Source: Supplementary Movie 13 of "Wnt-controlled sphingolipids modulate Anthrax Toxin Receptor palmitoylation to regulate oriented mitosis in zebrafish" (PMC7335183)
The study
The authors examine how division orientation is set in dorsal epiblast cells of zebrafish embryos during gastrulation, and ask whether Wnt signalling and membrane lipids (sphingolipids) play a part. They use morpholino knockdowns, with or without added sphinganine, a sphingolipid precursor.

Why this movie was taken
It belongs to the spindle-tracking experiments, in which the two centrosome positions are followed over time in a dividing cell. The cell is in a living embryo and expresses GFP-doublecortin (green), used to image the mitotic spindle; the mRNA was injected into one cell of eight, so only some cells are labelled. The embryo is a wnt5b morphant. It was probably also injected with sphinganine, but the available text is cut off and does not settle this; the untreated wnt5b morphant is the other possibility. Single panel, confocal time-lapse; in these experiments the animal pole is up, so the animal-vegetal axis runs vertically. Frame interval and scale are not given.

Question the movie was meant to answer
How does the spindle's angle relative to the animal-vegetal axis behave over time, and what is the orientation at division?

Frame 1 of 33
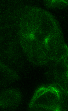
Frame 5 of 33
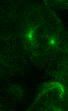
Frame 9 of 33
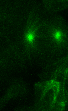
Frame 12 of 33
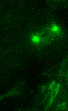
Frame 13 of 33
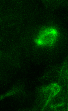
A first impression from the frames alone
The division axis took the longer way round to the animal-vegetal axis. Seen: the axis starts about 70-75° from animal-vegetal, with the left centrosome nearer the animal pole. Raising that centrosome by about 70-75° would have been the shortest route to alignment. Instead the left centrosome sinks and the right one rises. The axis passes through perpendicular around frame 8 and keeps the same sense until near-alignment at frame 18, roughly 100° in all. The centrosome that began slightly animal becomes the vegetal pole. Inference: a symmetric restoring torque toward animal-vegetal should turn the axis the short way, so the early turn (frames 5-8) moves against the supposed cue. Possible causes are a persistent handed rotation of nucleus or cell, a cue that distinguishes the two poles, or alignment sensing that starts only once the spindle forms.

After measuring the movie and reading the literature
Centrosomes wander first, then the spindle aligns directly
In one dividing zebrafish cell the line joining the two centrosomes turned about 100 degrees, the longer way round to the embryo's main axis, but the part that led away from the axis came before a spindle was visible, and from the time the spindle appeared it turned to the axis by the short way.

Not testable here: when the nuclear envelope breaks down, where the actin cap lies, which centrosome is older, and what torque acts. This is one cell in projection, without nuclear or cap markers or a wild-type spindle movie.

The reported turn is real. The line between the centrosomes starts 66-73° from the animal-vegetal axis with the left centrosome slightly animal-ward. After jitter in frames 1-4 it turns almost steadily, is perpendicular at frames 8-9 and comes within about 5° of the axis at frame 18, a net 103°. The centrosome that began animal-ward becomes the vegetal pole. Projected separation is near its maximum at the crossing, so this is not a depth flip. A neighbour turned 18° the same way by frame 8, so tissue rotation may supply much of the early turn, but it had turned slightly the other way by frame 18. The spindle later falls back and divides about 22° off axis.

The argument that the turn defies a restoring torque fails. Through frame 11 no microtubules are visible between the centrosomes; the signal jumps at frames 12-14. The spindle appears with its right pole already up, about 60° from the axis, and takes the short way. The paper places its torque-bearing cap in metaphase, so it predicts nothing for frames 5-8.

The other rescued cell, Movie 15, first swings about 69° away from the axis and then aligns from 27° to 92° after assembly. So 2 of 2 rescued cells take the short way once a spindle exists. Among three unrescued cells, one does so in part, one stays across the axis and one passes it. No other cell of four repeats the full long route.

Three results cut against a tidy story. In both rescued cells the return towards the axis begins before assembly, by about 30°. Here, half the turn from frame 4 precedes assembly. And after assembly all five cells turn counter-clockwise on screen (two-sided sign test 0.06, windows chosen after viewing), although three of five turned clockwise earlier. A handed bias is not excluded.

The paper already plots such passages: 2 of 7 rescued cells in Supp. Fig. 2b and at least 3 of 7 in Supp. Fig. 6d cross perpendicular on the way to the axis or part of the way. It calls the initial angle random and does not discuss route. Prophase centrosome positioning by nuclear rather than external cues is known in human cells, and planar spindle rotation in Xenopus. What remains is modest: in two cells, movement off axis precedes the visible spindle. A cohort with nuclear and cap markers, scored from assembly, would settle route and handedness.

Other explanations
- Handed rotation (about 15%, raised on recheck). For: just after assembly 5 of 5 cells in 4 movies turned counter-clockwise on screen (Movie 13 34 to 86°, Movie 15 27 to 92°, Movie 12 main 74 to 117°, Movie 12 upper-left 38 to about 60°, Movie 14 162 to 169°); two-sided sign test 0.06, the windows were picked after viewing, and Movie 14's 7° is small. In three of them this is also the short way, so they cannot separate the ideas. Against: before assembly 3 of 5 turned clockwise (Movie 15, both Movie 12 cells) and 2 counter-clockwise; Movie 13 falls back clockwise at frames 19-21; Supp. Figs 2a and 6c show crossings of the opposite sign, if plotted signs are raw. Nuclear rotation not testable.
- A cue that distinguishes the two poles (about 8%): the paper's cap is one-sided, but cap and centrosome age are not labelled here. Not needed to explain the turn after assembly.
- Local tissue or cell rotation (about 8%): neighbour +18° by frame 8, so it may produce much of the turn 'against the cue'; net -9° by frame 18.
- Depth tilt (about 2%): projected length near maximal at the crossing. Pole swap: excluded by small steps.
- Chance: a freely turning near-perpendicular axis takes either route about equally; compatible with the best explanation.

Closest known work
Nearest: PMC7335183, the source (passages, figures and supplement opened). Same: random initial angle, directed rotation to A-V, signed traces that cross perpendicular. Left over: only that in Movie 13 the away-from-axis part precedes the visible spindle, plus the same order in Movie 15 (2 of 2 rescued cells).
- PMC10791920 (LINC complex, RPE-1; passages opened). Same: prophase centrosome position set by a nuclear cue, independently of external cues; it cites prophase nuclear rotation. Differs: human cells on micropatterns, no embryonic axis.
- PMC7262599 (perinuclear actin; passages opened). Same: compares the centrosome axis at NEBD with the metaphase axis to measure spindle rotation. Differs: cultured cells.
- PMC3332010 (Xenopus epiboly; passages opened). Same: planar spindle rotation through metaphase until anaphase. Differs: variable final directions.
- The authors' earlier paper (ref. 5 in the text) was not found and not read; it may show the wild-type phase relation.

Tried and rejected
- My first report's claim that there is no constant handedness was too strong: after assembly 5 of 5 cells turn counter-clockwise. Narrowed.
- First neighbour-rotation registration failed its control and was replaced.
- Cell-outline fits merged with the neighbour and frame edge; cell long axis not used.
- Moment fits unstable and not used: Movie 13 frames 12, 23-26; Movie 15 frames 39, 53; Movie 14 frames 34, 48; Movie 12 main frames 18-22; Movie 12 upper-left after frame 12, when it reaches the edge.
- Movie 12 main pole angle cannot be followed when nearly end-on, frames 9-13, so its turn past A-V may be partly projection.
- Matching Movie 13 to a trace in Supp. Fig. 2b failed.

